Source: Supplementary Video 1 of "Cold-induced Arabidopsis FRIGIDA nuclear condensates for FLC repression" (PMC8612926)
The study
FRI is an activator of the floral repressor gene FLC. The authors use plants carrying a FRI–GFP fusion to examine where FRI is in the nucleus and how this relates to FLC transcription when temperature changes.

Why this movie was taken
It follows FRI–GFP in live root-tip cells of Arabidopsis thaliana (Col-0 background) after a change from cold to warm. Seedlings had been grown in the warm for 6 days and then kept at 5 °C for 1 week. On a temperature-controlled confocal stage they were first held at 4 °C, then raised to 22 °C; 00:00 (hours:minutes, top left) marks the rise. Green is FRI–GFP, which can form bright nuclear spots that the authors call condensates. There is one green channel, with no separate DNA or nuclear marker. Each frame is a maximum projection of 12 planes 1 µm apart, taken every 15 or 20 min for about 5 h. Scale bar 5 µm.

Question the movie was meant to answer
What happens to the nuclear FRI–GFP signal, including any bright spots, over the hours after the temperature is raised?

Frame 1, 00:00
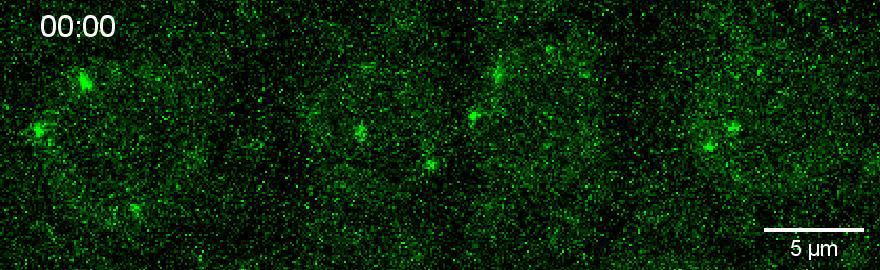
FRI is a coiled-coil scaffold protein that, in other work, assembles with partners such as FRL1, FES1, SUF4 and FLX and recruits chromatin and transcription machinery to FLC, keeping this floral repressor highly expressed in warm-grown plants. Col-0 carries a defective FRI allele of its own, so the fusion presumably supplies the working activator. Prolonged cold lowers FLC transcription, and Polycomb then silences the gene over weeks. After one week at 5 °C that silencing is probably only partial, which leaves room for FRI to act again on warming.

At the moment of warming, these root-tip cells are still in their cold state: FRI–GFP is split between a faint pool spread through what appear to be four neighbouring nuclei and a few condensates, roughly half a micrometre across, clearly brighter than that pool. Most nuclei show about two, often near the edge of the diffuse signal, although projection and the lack of a DNA marker leave their true depth and relation to FLC unknown.

The experiment asks whether this concentrated pool is reversible. If cold-dependent interactions hold FRI together, warming should shrink the condensates, perhaps returning FRI to the nucleoplasm. Degradation or bleaching could also dim them, so the diffuse pool matters as much as the spots.

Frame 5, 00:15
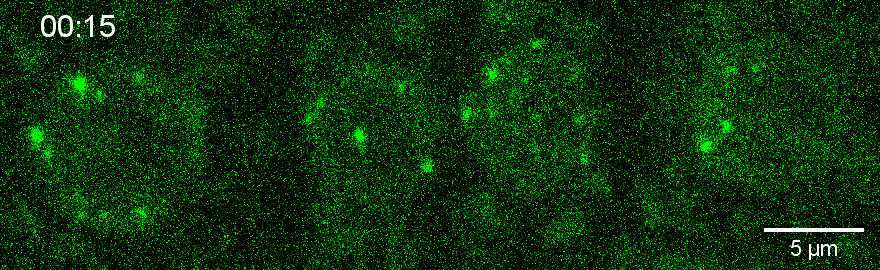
The condensates survive the first quarter-hour of warming. Every prominent FRI–GFP body can be matched to one at 00:00, within roughly half a micrometre of its old place in the nucleus, and none has clearly dissolved. If the tissue has already reached 22 °C, FRI is not held together by an interaction that melts as soon as the cold is removed. Loss, if it comes, would more likely depend on slower steps, such as changes in partner proteins, RNA or FRI turnover. Such limited movement suggests bodies confined by, or attached to, chromatin or the nuclear periphery, though two time points cannot separate these.

Smaller, dimmer bodies now stand out around the nuclear margins, so my earlier count of about two per nucleus was probably too low. Some coincide with faint signal at 00:00, and this frame is more finely sampled, so they need not be new assembly. For the same reason, the apparent brightening is not good evidence that FRI is still accumulating. The diffuse nucleoplasmic pool remains.

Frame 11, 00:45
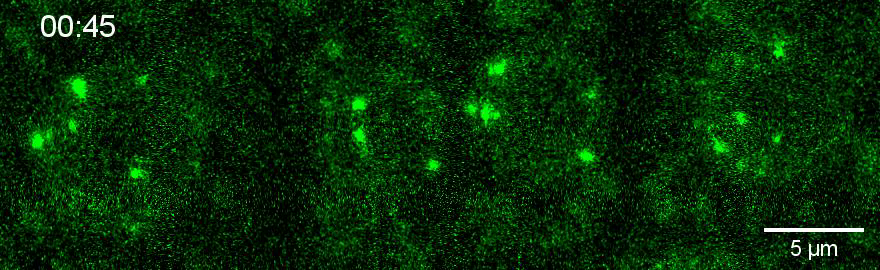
FRI remains condensed 45 minutes into warming, and several smaller bodies have become more prominent rather than dissolving. In the third nucleus, a weak body on the margin farther from the second nucleus strengthens steadily through 00:45, while a faint spot beside the opposite margin becomes one of the brightest. The second nucleus gains a distinct body beside its persistent central one, and the fourth has one not evident before 00:45. Meanwhile, the two main bodies of the first nucleus stay put, although its lower body gives way to a brighter one about 2.3 µm farther in. The fourth's original pair shifts by about 0.7 µm but also spreads from roughly 1.4 to 1.8 µm apart, so its bodies move relative to each other and not only with the nucleus.

FRI may still be redistributing into existing assemblies, perhaps by recruitment or local fusion, but no merger is resolved. Bodies moving between planes 1 µm apart could also brighten or appear. The diffuse pool looks weaker, but the smoother, higher-contrast current image prevents me from calling that depletion. Either way, cold-induced assembly is not reversing quickly.

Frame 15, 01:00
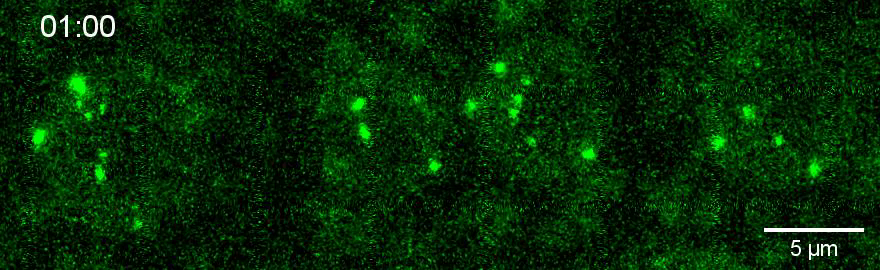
FRI condensates are now turning over or moving individually, without net dissolution. Several bodies hold their places: the two largest in the first nucleus, the three main ones in the second, and the two far-apart bodies on opposite margins of the third. Between these apparently anchored bodies, smaller ones rearrange. In the third nucleus, the bright cluster of 00:45 is gone from its place, and a dimmer pair lies about 1.4 µm away; in the first, a lower body is replaced by one nearly 2 µm aside, with several small bodies nearby. Their neighbours barely shift, so whole-nucleus movement cannot explain this.

Either bodies travelled and perhaps split, or some dispersed while others assembled; 15-minute sampling cannot tell, and moving between optical planes could contribute. The body that appeared in the fourth nucleus by 00:45 has vanished, and a bright one has appeared some 6 µm away, so my earlier reading of gains as progressive recruitment was too strong. Nucleoplasmic FRI remains visible, with no clear rise to suggest release.

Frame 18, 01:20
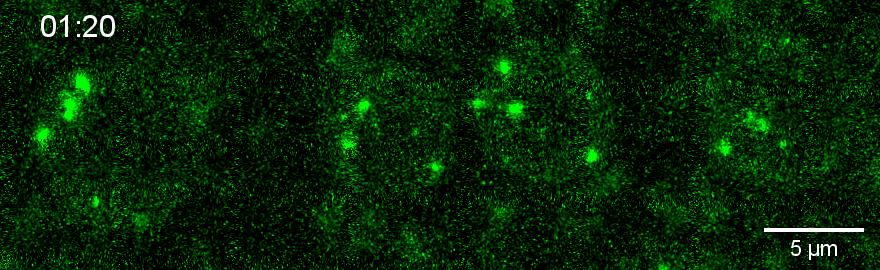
FRI is now gathered into fewer, mostly bright bodies, as expected if small condensates are coalescing while the anchored ones persist. In the third nucleus, the close pair of 01:00 is replaced by one bright body near its midpoint, the best candidate for fusion so far. In the first nucleus, the small bodies beneath its largest condensate are gone, and a bright two-lobed body lies close by. Local recruitment, or movement into better focus, could also explain it.

Elsewhere FRI is lost from specific sites: the lower pair in the first nucleus disappears, with only a small body about 1.5 µm away, and the bright outer body of the fourth is gone. Such losses could be early dissolution, but the persistent bodies have not faded together and the diffuse pool has not clearly risen. One body I called anchored in the second nucleus has apparently moved by more than 1 µm, so that anchoring is at best temporary.

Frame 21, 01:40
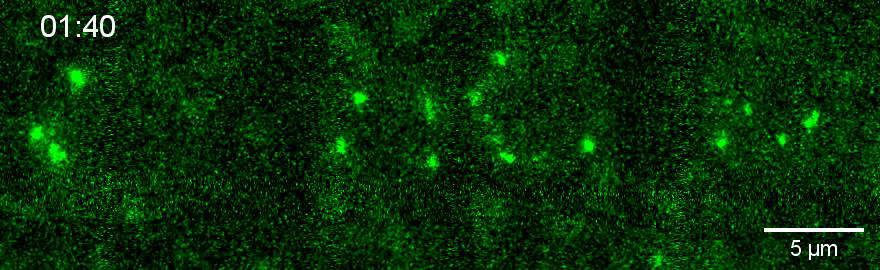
FRI continues to rearrange between persistent and mobile condensates, with no net dissolution. Two main bodies in the first nucleus, three in the second and three in the third all shift together by only about 0.3 µm, so growth or drift of the root can explain their movement. These bodies probably sit on a stable nuclear structure, though which one is unknown.

Other bodies change far more. In the first nucleus, the two-lobed body leaves its place and a similar one lies about 2.5 µm away, beside a different neighbour. This suggests travel as a unit, although dispersal and new assembly would look the same. The second nucleus gains a dim elongated body, and the fourth a bright outer one.

The third nucleus loses its suspected fusion product, while a bright body and weaker ones now lie along its margin. My 01:20 reading of coalescence into fewer bodies is therefore not supported: any merger was short-lived. The diffuse pool shows no clear rise, so release into the nucleoplasm remains unproven.

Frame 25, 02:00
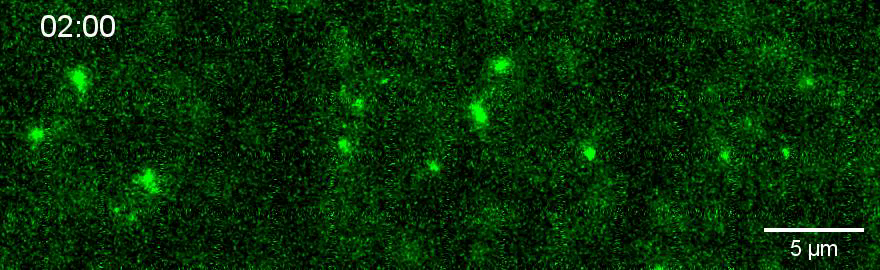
FRI is still condensed after two hours of warming, but loss now outweighs gain in two nuclei, a possible first sign of net loss. In the second nucleus, the elongated body disappears and one of the three persistent bodies dims while the other two hold. In the fourth, the bright outer body is gone and only a weak one lies about 2 µm away; three remaining bodies shift together by about 0.6 µm, as expected from nuclear or root movement. The nucleoplasm does not gain what the condensates lose: its excess over the dark gaps between nuclei is down by about a third since 01:00. FRI turnover would lower both pools, as would bleaching or changing focus; simple release into the nucleoplasm would not.

The first and third nuclei do not follow this trend. The first's two lasting bodies stay put while its two-lobed body is replaced by a similar one nearly 5 µm away, probably an untethered assembly travelling again, although reassembly is possible. In the third, one margin body becomes larger and brighter as weaker neighbours vanish, along with the bright body farther along that margin. This is consistent with recruitment or fusion, but no merger is resolved.

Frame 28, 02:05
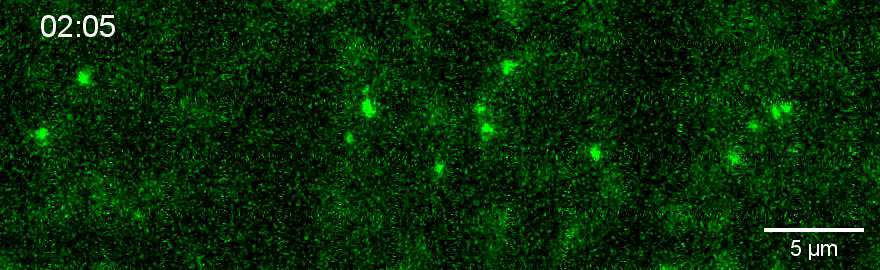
FRI is still exchanging between sites, and the net loss suspected at 02:00 has not been recovered; its place has changed. In the second nucleus the upper body is brighter as its neighbour weakens, and the fourth gains a close bright pair while a faint body beside it strengthens in place. Loss now falls on the first and third nuclei instead, so the four nuclei do not yet change together.

The fourth nucleus also loses two bodies, each about 2 µm from the new pair. They may have moved together without merging, or dispersed while FRI condensed elsewhere; a shift in depth could also contribute. In the third nucleus, two smaller bodies about 1 µm apart flank the former site of the enlarged margin body, consistent with splitting, though no division is resolved.

The first nucleus shows the clearest loss: its mobile two-lobed body disappears without a bright replacement, while its two lasting bodies remain, the larger now reduced. Nucleoplasmic FRI shows no matching rise. If the clock's five-minute step is correct, this remodelling is much faster than any overall response to warming.

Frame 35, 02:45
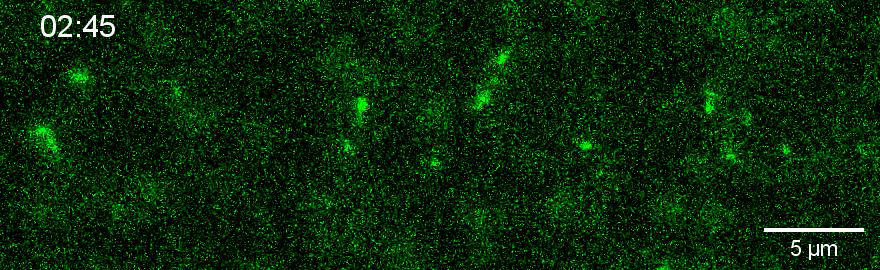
FRI stays condensed almost three hours into warming, with the same split between anchored and mobile bodies, but several of the changes at 02:05 were brief. By 02:25 the fourth nucleus has lost its close bright pair, and bodies again lie at or within about 1 µm of the two sites that had emptied. The third nucleus's two small bodies are likewise one elongated body again. Either FRI assemblies return to preferred sites or bodies had moved in depth; the apparent split did not last.

The three bodies of the second nucleus, and the far-margin body of the third, stay within about 0.6 µm. Three bodies of the fourth hold their places from 02:25, while its outer body is gone by 02:45 and an elongated one lies nearly 5 µm away, on the margin nearer the third nucleus, having either travelled or reassembled. In the first nucleus, a weak body appears at 02:25 and then vanishes as the lower anchored body gains a second lobe, possibly by docking. The loss I called clearest at 02:05 may therefore have been temporary.

Lasting bodies look dimmer in all four nuclei by 02:45, and the nucleoplasmic signal is fainter as well. FRI loss would fit this better than release alone, though bleaching, focus or noisier sampling could contribute.

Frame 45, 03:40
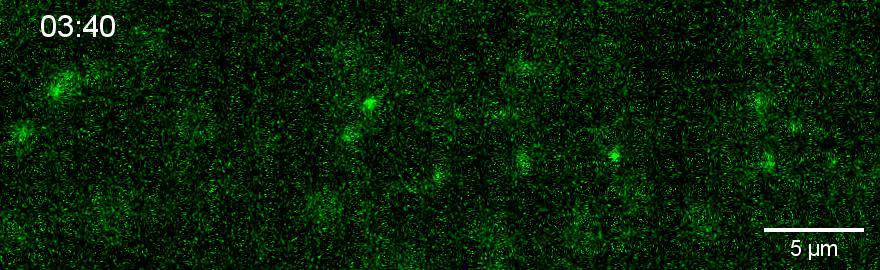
FRI stays condensed well past three hours, but in fewer and weaker bodies, and the first nucleus shows how a mobile condensate could shuttle between anchored ones. By 03:00 the lower body has lost its second lobe and a separate body sits between the two anchors; by 03:20 a body adjoins the upper anchor, and by 03:40 they form one elongated assembly. The docking I inferred at 02:45 was therefore short-lived, though dispersal and reassembly remain possible.

The third nucleus loses its bright elongated body to weaker, scattered ones, while its far-margin body and the second nucleus's three persist. The fourth's four bodies also keep their arrangement, so its recently arrived one now behaves as if anchored. Condensed FRI signal summed over all four nuclei is nevertheless only about 40% of its 01:00 level, and the nuclei barely stand out from their surroundings. The two pools have thus shrunk together, as expected from falling FRI, bleaching or lost focus rather than from release alone.

Between 03:20 and 03:40 the file lengthens by roughly 9%, but bodies within single nuclei also move apart by a similar proportion, along and apparently across the file. A stretch of the whole image or tissue explains this better than cell elongation resuming in the warmth.

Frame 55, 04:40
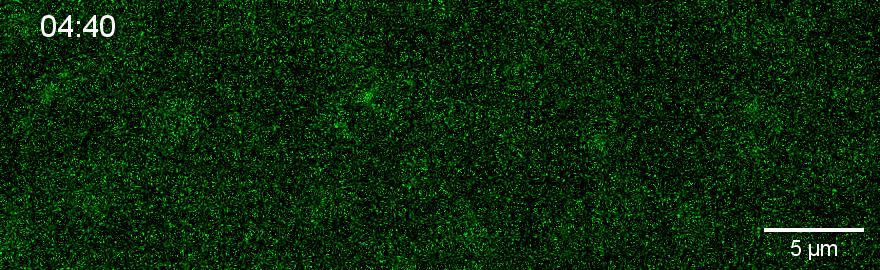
FRI–GFP condensates now fade almost completely in all four nuclei, the steepest part of a decline that was already under way. At 04:00 most still occupy their earlier sites, many dimmer, although the first nucleus's elongated assembly has separated into smaller bodies; the third nucleus's upper body holds its brightness while others weaken. By 04:20 many are barely detectable, and by 04:40 only weak traces remain, clearest at the second nucleus's upper body.

The traces lie close to former condensates, so FRI seems to be lost in place rather than by movement or fusion. Loss spread over about two to three hours fits slow remodelling of partners or RNA, or FRI turnover, better than direct melting by warmth. Release alone should have brightened the nucleoplasm, which instead is scarcely distinguishable from its surroundings, so a fall in detectable FRI–GFP is more likely. Degradation could cause it; bleaching, focus drift or the increased noise could also contribute to a fade shared by all nuclei.

Nuclear spacing stops increasing, and the second and third nuclei move about half a micrometre closer, so there is no sign of sustained cell elongation.

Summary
FRI is a scaffold protein that, in other work, brings partner proteins and transcription machinery to FLC. In these cold-treated root cells it is shared between a faint nucleoplasmic pool and a few condensates (00:00). Warming does not dissolve them at once. By 01:00 all four nuclei show prominent bodies, more than were evident at the start, although finer sampling may exaggerate the gain.

From then until about 03:40, FRI is continually rearranged. Some bodies keep their places, as in the second nucleus, probably tethered to a nuclear structure. Others appear, vanish or turn up micrometres away, by travel or by dispersal and reassembly. Apparent fusions and splits are brief, and none is resolved; several changes at 02:05 are undone by 02:25.

Beneath this remodelling, condensed FRI declines. Loss outweighs gain by about 02:00, lasting bodies are dimmer in all four nuclei by 02:45, and the summed condensate signal is about 40% of its 01:00 level by 03:40. The nucleoplasmic signal falls in parallel. The fade then steepens, leaving only weak traces by 04:40. Any fall in partner or RNA binding, or in FRI itself, would be consistent with this slow course, but none is shown.

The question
The movie answers this partly. FRI–GFP condensates persist and rearrange for more than three hours at 22 °C (01:00, 01:40, 02:45), declining gradually from about 02:00, then fade almost completely between 04:00 and 04:40. This is consistent with warming slowly reversing the condensed state. The paper's companion movie supports reversibility: after a 3 h warm spike the nuclei show almost no condensates, and over 6 h of renewed cold they build up and persist.

The cause of the loss is not settled. The nucleoplasmic pool shrinks along with the condensates, the opposite of what release alone predicts, so falling FRI–GFP or a general loss of signal is more likely. Bleaching, focus drift and noisier late frames could contribute. In the companion movie, 19 time points in the cold did not remove the condensates, which argues against bleaching alone if the settings were similar, but new assembly there could mask it. With only about four nuclei and no FLC readout, the movie cannot link condensate loss to transcription.

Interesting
1. Anchored and mobile condensates coexist. In the second nucleus, bodies persist near the same sites from 01:40 to 02:45, while the first nucleus's two-lobed body of 01:40 has left its place by 02:05. Anchored bodies may bind chromatin or the nuclear envelope. I am moderately confident; faster imaging with histone, envelope and FLC-locus markers would test it.

2. Bodies may dock and separate without lasting fusion. The lower anchor in the first nucleus carries a second lobe at 02:45 but has lost it by 03:00. This could mean gel-like material or a coat that resists merging. My confidence is low, because projection can mimic contact; rapid three-dimensional imaging and photobleaching recovery would test it.

3. Condensates become more prominent before they are lost (00:00 to 01:00). Rewarming may briefly favour FRI assembly, perhaps through renewed synthesis or transcription. My confidence is low, because sampling differs between frames; fixed acquisition settings, a 4 °C control and translation or transcription inhibitors would test it.

